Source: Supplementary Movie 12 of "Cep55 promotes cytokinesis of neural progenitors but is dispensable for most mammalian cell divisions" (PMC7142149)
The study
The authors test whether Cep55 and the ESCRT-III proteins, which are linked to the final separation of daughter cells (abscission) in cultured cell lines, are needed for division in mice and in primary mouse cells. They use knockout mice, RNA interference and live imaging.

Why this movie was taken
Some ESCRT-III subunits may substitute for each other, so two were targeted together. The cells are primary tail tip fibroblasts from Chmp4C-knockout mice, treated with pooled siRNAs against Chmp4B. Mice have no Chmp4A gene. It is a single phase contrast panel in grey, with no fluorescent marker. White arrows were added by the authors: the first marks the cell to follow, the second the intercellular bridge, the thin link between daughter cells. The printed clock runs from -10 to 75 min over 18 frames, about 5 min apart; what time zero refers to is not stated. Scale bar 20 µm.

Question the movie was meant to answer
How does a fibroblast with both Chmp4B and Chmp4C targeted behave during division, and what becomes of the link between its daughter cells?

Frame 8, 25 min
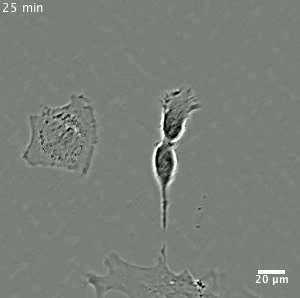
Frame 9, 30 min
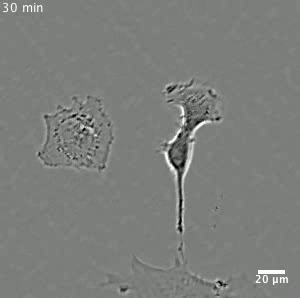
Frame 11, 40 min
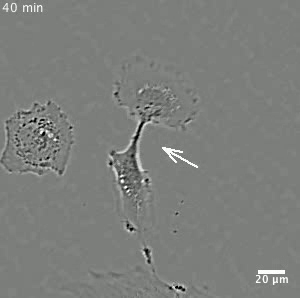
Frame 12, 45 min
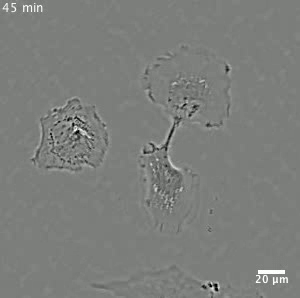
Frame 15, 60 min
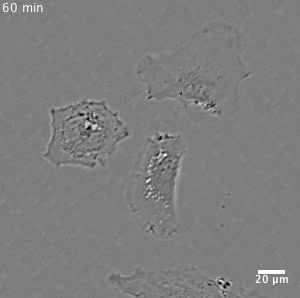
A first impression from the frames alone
A short bridge without a visible midbody parts at one end while the lower daughter's flank collapses. Seen: the bridge stays about 20 µm long, becomes faintest next to the upper daughter and parts there between 50 and 55 min, leaving a stub on the lower daughter. No dark knob is resolved. At 50 min the lower daughter's far flank already has a dark, folded edge, and by 55 min that flank is a straight, bright, retracted margin, so its collapse had probably started before the break was seen. Established: bridges can be cut by ESCRT-III beside the midbody, and in human fibroblasts tension can also rupture them. Inference: contraction of the lower cell may have delivered a sudden pull to an already thin, asymmetric weak point, giving a mechanical exit that hides a CHMP4 defect. The reverse order, with loss of bridge tension allowing the flank to collapse, is equally possible at 5 min sampling. Neither bridge root moved much before the break, which is evidence against simple tearing.

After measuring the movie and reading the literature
Cell link parts nearer one daughter
In one mouse fibroblast with two abscission genes targeted, the thin link between the daughter cells parted nearer one daughter in the same five minutes in which the other daughter's side edge pulled in, but a control cell also parted its link at one end, and the movie cannot show whether the two events are connected.

This is one break in one cell, and the tests that would settle its cause (faster imaging, markers, tension, more cells) cannot be run here.

The break is real. After the drifting stage is registered on debris specks, the profile along the bridge returns to background over about 7 µm at 55 min, between a short spur on the upper daughter and a longer stub on the lower one. The same measurement finds the obvious break in a control movie. It lies about a third of the way from the upper cell. Just before parting the bridge is faint at both ends, with one dark middle segment where the stub later lies. That fits one-sided abscission; calling the segment a midbody is inference.

The flank retraction is also real, and it does share the break's interval: the lower daughter's right margin moves about 16 µm, roughly three times the next step. That counts against treating the two events as unrelated. It does not show that the flank broke the bridge. The margin was still fully spread at 50 min, so the claim that collapse had already begun is not supported. The retreat is mainly across the bridge, and the lower bridge root hardly moves. Retreat then continues for 20 min as the opposite edge advances, and the sister forms a similar rear later, with no bridge. Repolarisation explains this best; release of the flank by the break is the main rival.

Of five other movies, the control-siRNA cell in Movie 11 clearly parts at one end and keeps a dark knob on one daughter. Movie 4, wild type, probably does the same. Movies 5 and 14 are too coarse, and the bridge regresses in Movie 13. One-ended parting is therefore not a sign of Chmp4B loss.

The paper shows this cell in Fig. 7c without the breaking frames and reports completion and timing for the population. It discusses traction, and reports that Cep55-null fibroblasts separate on soft plates. Traction rupture is established in human fibroblasts (PMC5823655), and a review proposes it for these very movies (PMC9730121). What is left as new is one coincidence in one cell. Whether residual ESCRT, another fission protein or traction cut the bridge cannot be told from unlabelled phase contrast.

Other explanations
Relation of flank to break (with the 60% above, these sum to 1):
(1) The break releases the flank: 25%. For: same interval, step of 22 px followed by smaller ones; margin still fully out at 50 min. Against: smooth concave margin beside the bridge from frame 11.
(2) Flank contraction breaks the bridge: 10%. For: same interval. Against: direction, still root, no retreat before 50 min.
(3) Gap or retraction is an imaging artefact: 5%. Against: registration, background null, persistence to frame 15.
Cutting agent, a separate question: steady traction without ESCRT, residual Chmp4B (mRNA about 10% on plastic; blot band nearly gone), or another fission protein. For traction: shown in human fibroblasts and suggested for this paper's movies. Against traction being needed: little change in bridge length before the break (24 to 25 µm), and Cep55-/- fibroblasts separate on soft plates (42 of 46 on 0.2 kPa), though these were not Chmp4B/C cells. I cannot rank these from phase contrast.

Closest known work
PMC9730121 (opened), nearest: review proposing mechanical rupture when daughters migrate apart, citing the movies of this source paper; also describes one-sided scission beside the midbody. Differs: migration over distance, not flank retraction.
PMC5823655 (opened): human fibroblasts whose midbody has dissolved are parted by traction without ESCRT; stiffness-dependent, fails on PLL. Differs: prior suspension, hours of stretching.
PMC6174351 (abstract only): one-sided abscission, midbody going to the opposite daughter.
PMC7142149 (source, opened): this cell, completion and timing only.
Left as new: the shared 5 min interval of flank retraction and break, in one cell.

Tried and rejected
Whole-frame phase correlation failed; debris registration used. Automatic cell-width mask and granule centroid were noisy; replaced by kymographs and an outer-margin measure. One script printed nothing, rerun. My first view that retreat was already under way at 50 min was dropped after a check. Recoil as a sign specific to Chmp4 loss was rejected: in control Movie 11 the knob-to-root distance falls from about 43 px to about 19 px in one interval (about 18 µm), but here there is no comparable knob to measure. Movie 11 flank positions are unregistered and were not used for timing. Movie 14 divisions were found, but 10 min steps are too coarse.

